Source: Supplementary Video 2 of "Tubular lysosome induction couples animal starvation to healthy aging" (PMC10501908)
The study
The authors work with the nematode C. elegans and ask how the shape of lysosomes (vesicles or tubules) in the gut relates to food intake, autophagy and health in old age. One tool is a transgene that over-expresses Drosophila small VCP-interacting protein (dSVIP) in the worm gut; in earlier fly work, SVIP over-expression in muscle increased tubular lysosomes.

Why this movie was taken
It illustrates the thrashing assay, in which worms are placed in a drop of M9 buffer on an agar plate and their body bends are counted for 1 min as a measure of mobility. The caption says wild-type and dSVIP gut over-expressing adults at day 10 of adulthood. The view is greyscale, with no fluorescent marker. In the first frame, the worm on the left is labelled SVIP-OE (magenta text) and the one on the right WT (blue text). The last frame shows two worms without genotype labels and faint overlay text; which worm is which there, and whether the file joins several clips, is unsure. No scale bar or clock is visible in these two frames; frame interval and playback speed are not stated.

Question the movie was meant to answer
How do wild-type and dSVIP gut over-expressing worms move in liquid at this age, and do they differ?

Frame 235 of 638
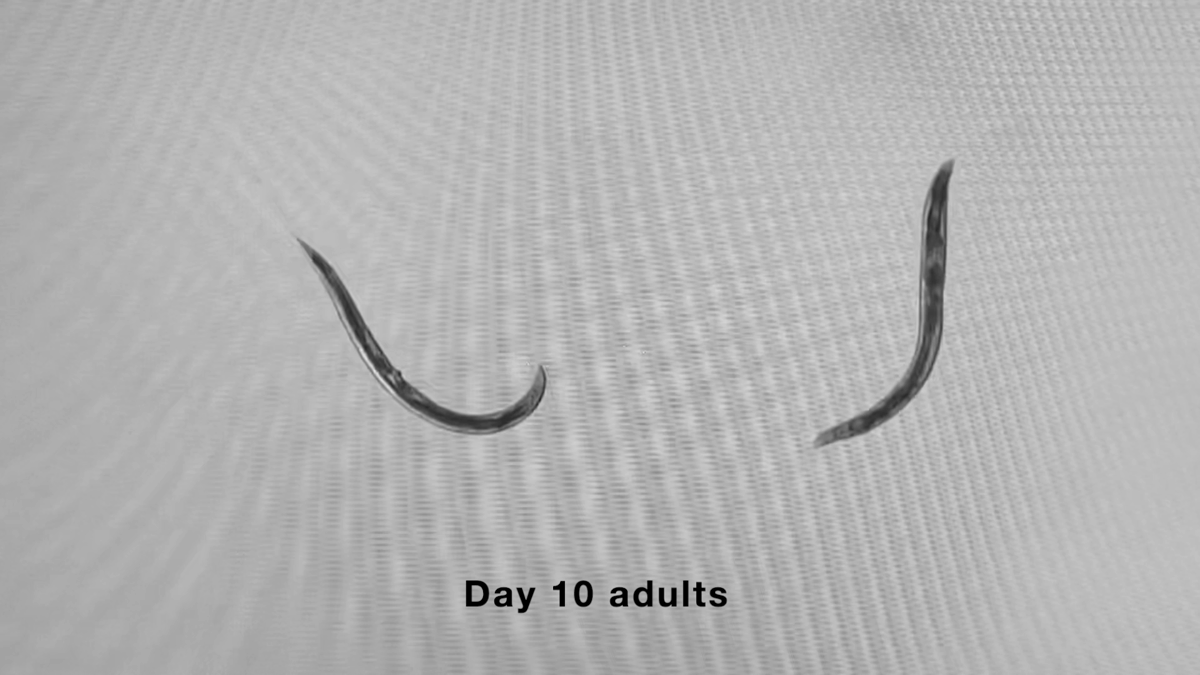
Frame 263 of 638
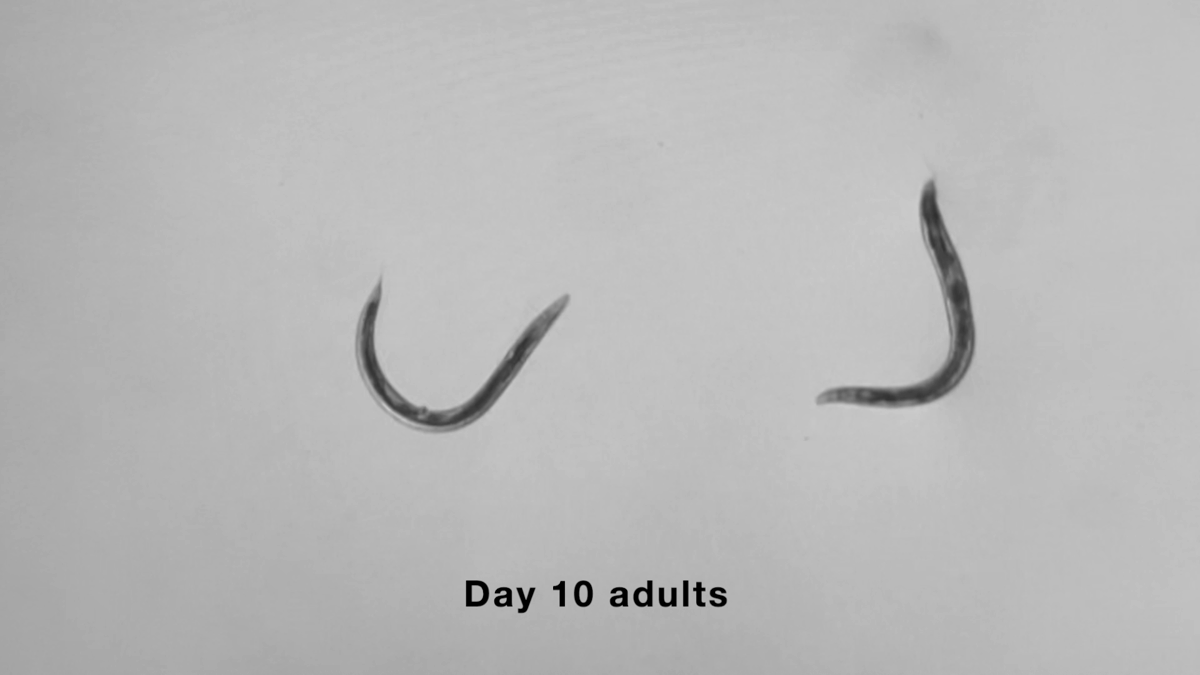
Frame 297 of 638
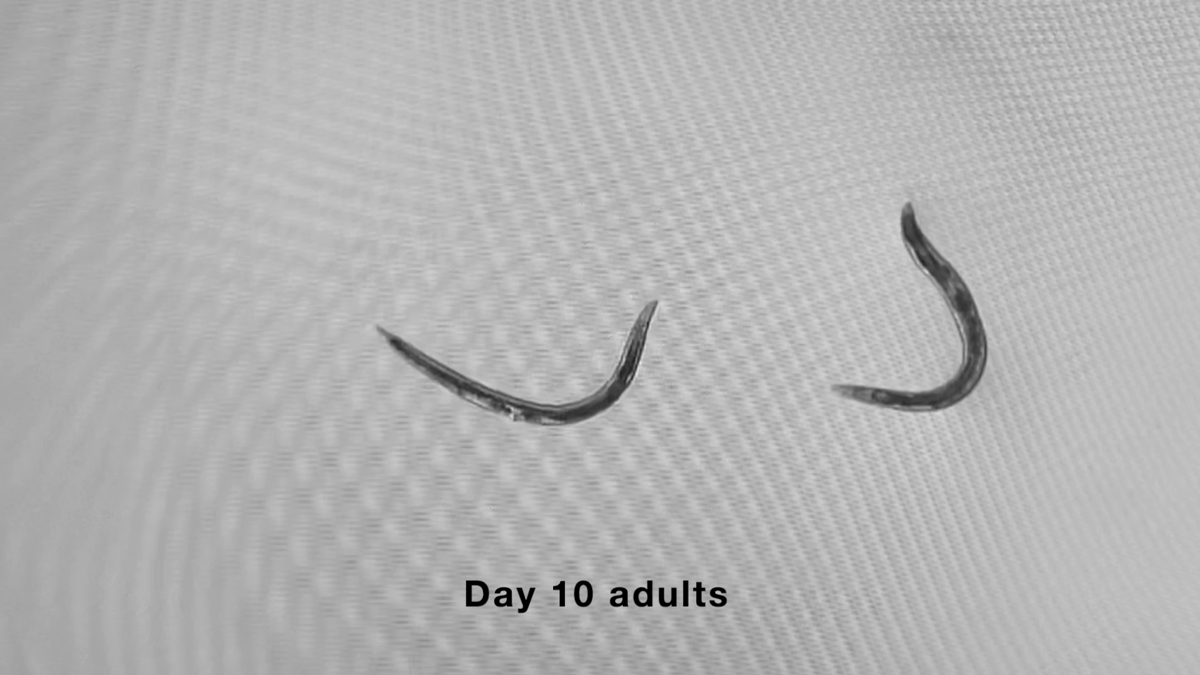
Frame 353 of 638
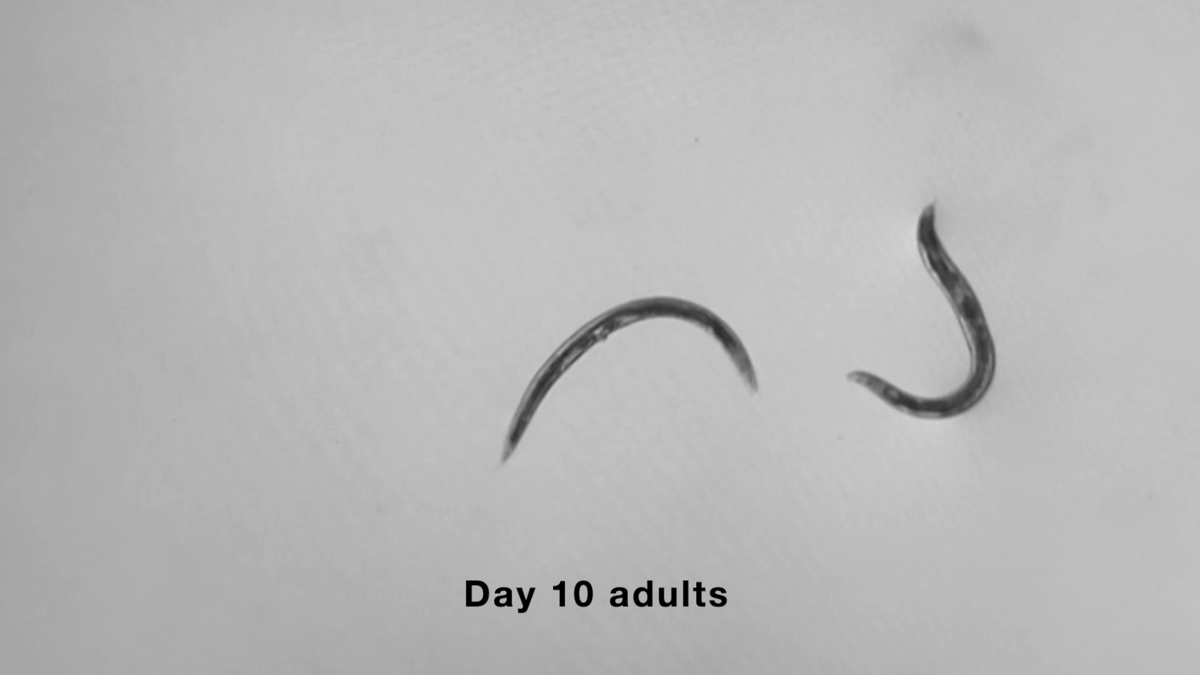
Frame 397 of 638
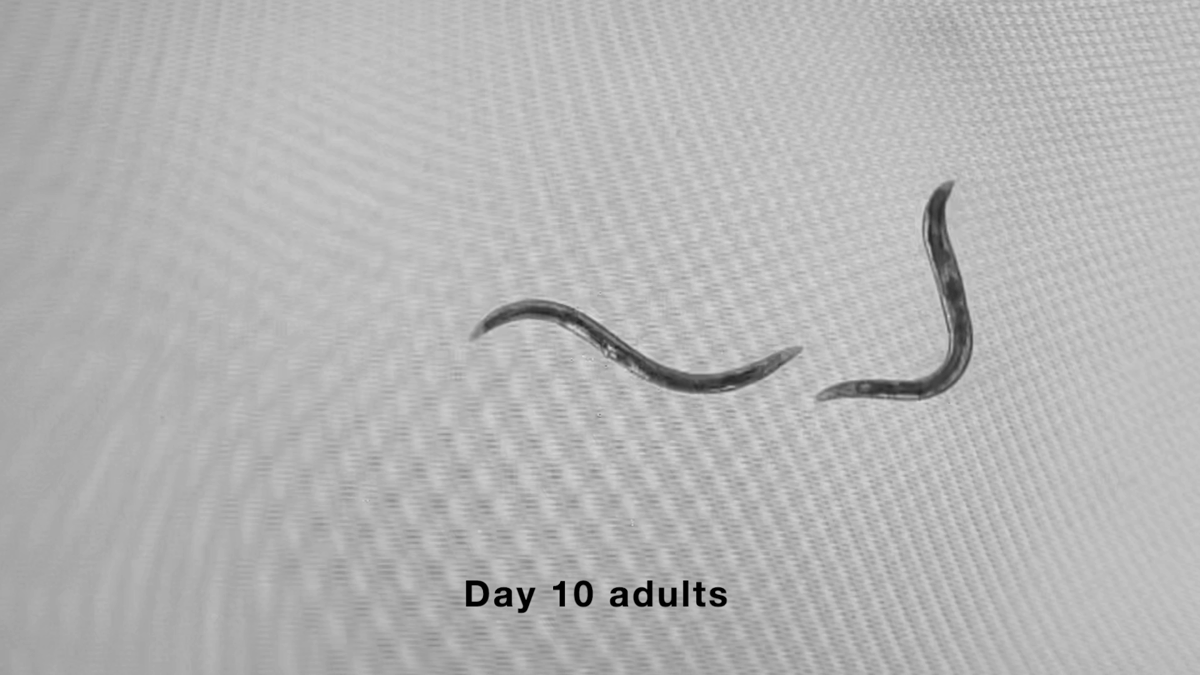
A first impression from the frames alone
The apparent stall contains a slow, one-sided modulation: the bend tightens and loosens without crossing to the other side. Seen: mid-body stays concave on one side, yet the bend deepens to about 328-353, opens by about 397-455, tightens again by about 527-546 and opens from about 573. The two tight phases are roughly 190 frames apart, many times the neighbour's fast cycle. Inference: the swimming oscillator may still run very slowly on top of a constant one-sided bias, so its trough does not reach reversal. That differs from both paralysis and a silent quiescent pause. Two tight phases cannot prove a rhythm.

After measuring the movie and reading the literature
Old worm's head moves while its body stays bent
During one long pause in swimming, the single old wild-type worm filmed kept its middle bent to one side almost unchanged while its head end slowly swung, so the apparent tightening and loosening of the bend came mostly from the head and tail ends.

This rests on one aged wild-type worm and one pause. There is no second aged wild-type worm, no clip without the neighbour, no neural or muscle signal and no frame rate, so cause, mechanism and any link to age or genotype are untested.

The first reader saw the stalled bend tighten and loosen without crossing over, and suggested a slow swimming oscillator on a one-sided bias. The outline does close, open, close and open, well above tracking noise and at constant body length. The mid-body does not cross again before the file ends. But most of the change lies elsewhere. The lower end is the head. From frame 275 to 565 the mid-body curvature is 7.15 +/- 0.45, the head and neck 1.20 +/- 1.56. Of the 79-degree opening, 5 degrees came from the mid-body, 47 from head and anterior, 27 from the tail half.

The head reversed against the body bend twice. The first time, at 387, the reversal stopped behind the neck. The second, at 571, ran rearward and the mid-body straightened, without crossing. So 0 of 2 flipped the mid-body and 1 of 2 was followed by its release. Before the pause the mid-body had bent the opposite way, so a permanent bias is not needed.

Several measurements go against a clean head-body split. The mid-body changes slightly and partly follows the head (correlation 0.54-0.73). The number of head reversals depends on threshold, and with a strict threshold the day-7 wild-type worm also has many unmatched head swings (11 of 26 matched; 26 of 31 with a looser one). The neighbour was close during both openings and outlines merged at 409, though the first opening began while it was away and other approaches did nothing similar.

The day-7 movie has no comparable hold in either worm: 93 frames or fewer, against 410 here.

I favour, as inference, a bent swimming pause with a freer head. Bent rest postures are known (PMC7478975), and quiescence in liquid is already scored irrespective of head movement. The source paper's thrashing panels (Figs 5e, 6f,k, 7c, 8a-c, Extended Data 7d) plot counts per minute only. What remains new is one measured example. Isolated aged worms filmed at known rate, scored for head reversals that do and do not reach the mid-body, would test it.

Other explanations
(a) First reader's slow mid-body oscillator on a one-sided bias. For: slow mid-body change 7.4, 6.8, 8.2, partly following the head (0.54-0.73), never crossing in the pause. Against: SD is 6% of the mean; 5 of 79 deg and 12 of 87 deg come from the mid-body; the mid-body was on the other side at 173; final straightening followed a head reversal. One repeat cannot show rhythm. About 15%; a single slow travelling stroke with strong bias is hard to separate from it.
(b) Touch or flow from the neighbour. For: the head opening steepened as its tip neared at 387-395, outlines merged at 409, and the 565-573 opening coincided with a near approach at about 569. Against: opening began by 345-375 and the neighbour was up to about 156 px away at 381; approaches at 337, 497 and 509 gave little change or tightening; distance versus rate of head bending -0.19 to +0.06; no beat coupling of the head (max 0.12; mid-body 0.26). Some distance minima may be segmentation error. As full cause 10%; contributing trigger 30%.
(c) Stiff or weak muscle at the bend. For: day-10 WT muscle has more actin breaks. Against: the same segment unbent and bent the other way earlier. About 5%.
(d) Imaging or editing artefact. Against: visible by eye, smooth, constant length. About 3%.

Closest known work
Nearest: PMC7478975 (passages opened). Swimmers alternate bouts and rests, hold a sharply bent/kinked posture at rest and show brief motionless 'posing' in a bent posture. Same: bent pause in liquid. Differs: no head-versus-body curvature in the passages read. What is left as new: one measured example in which the head reversed during such a hold.
PMC2834598 (passages opened): quiescence in liquid = few body bends irrespective of nose/head movement. Same: head may move while the body rests. Differs: no curvature map in the passages read.
PMC4102393 CeleST (passages opened): asymmetry and curling rise with age; attenuation of 100% means head active but tail not moving, and it changes little with age. Same: these quantities are already scored. Differs: population medians.
PMC5780042 (passages opened): head and body rhythms uncouple when the neck is inhibited. Differs: induced, and the tail keeps beating.
PMC3604732 (passages opened): head movement grows irregular with age on agar. Differs: crawling.
PMC8560089: abstract only.

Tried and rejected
Slow rhythm: longest spectral components are at or near record length, so periodicity is untestable. Entrainment by the neighbour: no head-beat correlation; approach analysis mixed. 'The second reversal flipped the mid-body': rejected, it only straightened (min +0.7). Comparing propagation counts between worms as a firm result: rejected, counts depend on threshold, on window edges and on episodes in day-7 WT whose slope suggests backward swimming. SVIP-OE after about 525 (caption overlap) and day-7 frames with touching worms were not used. No seconds are given because frame rate is unknown.

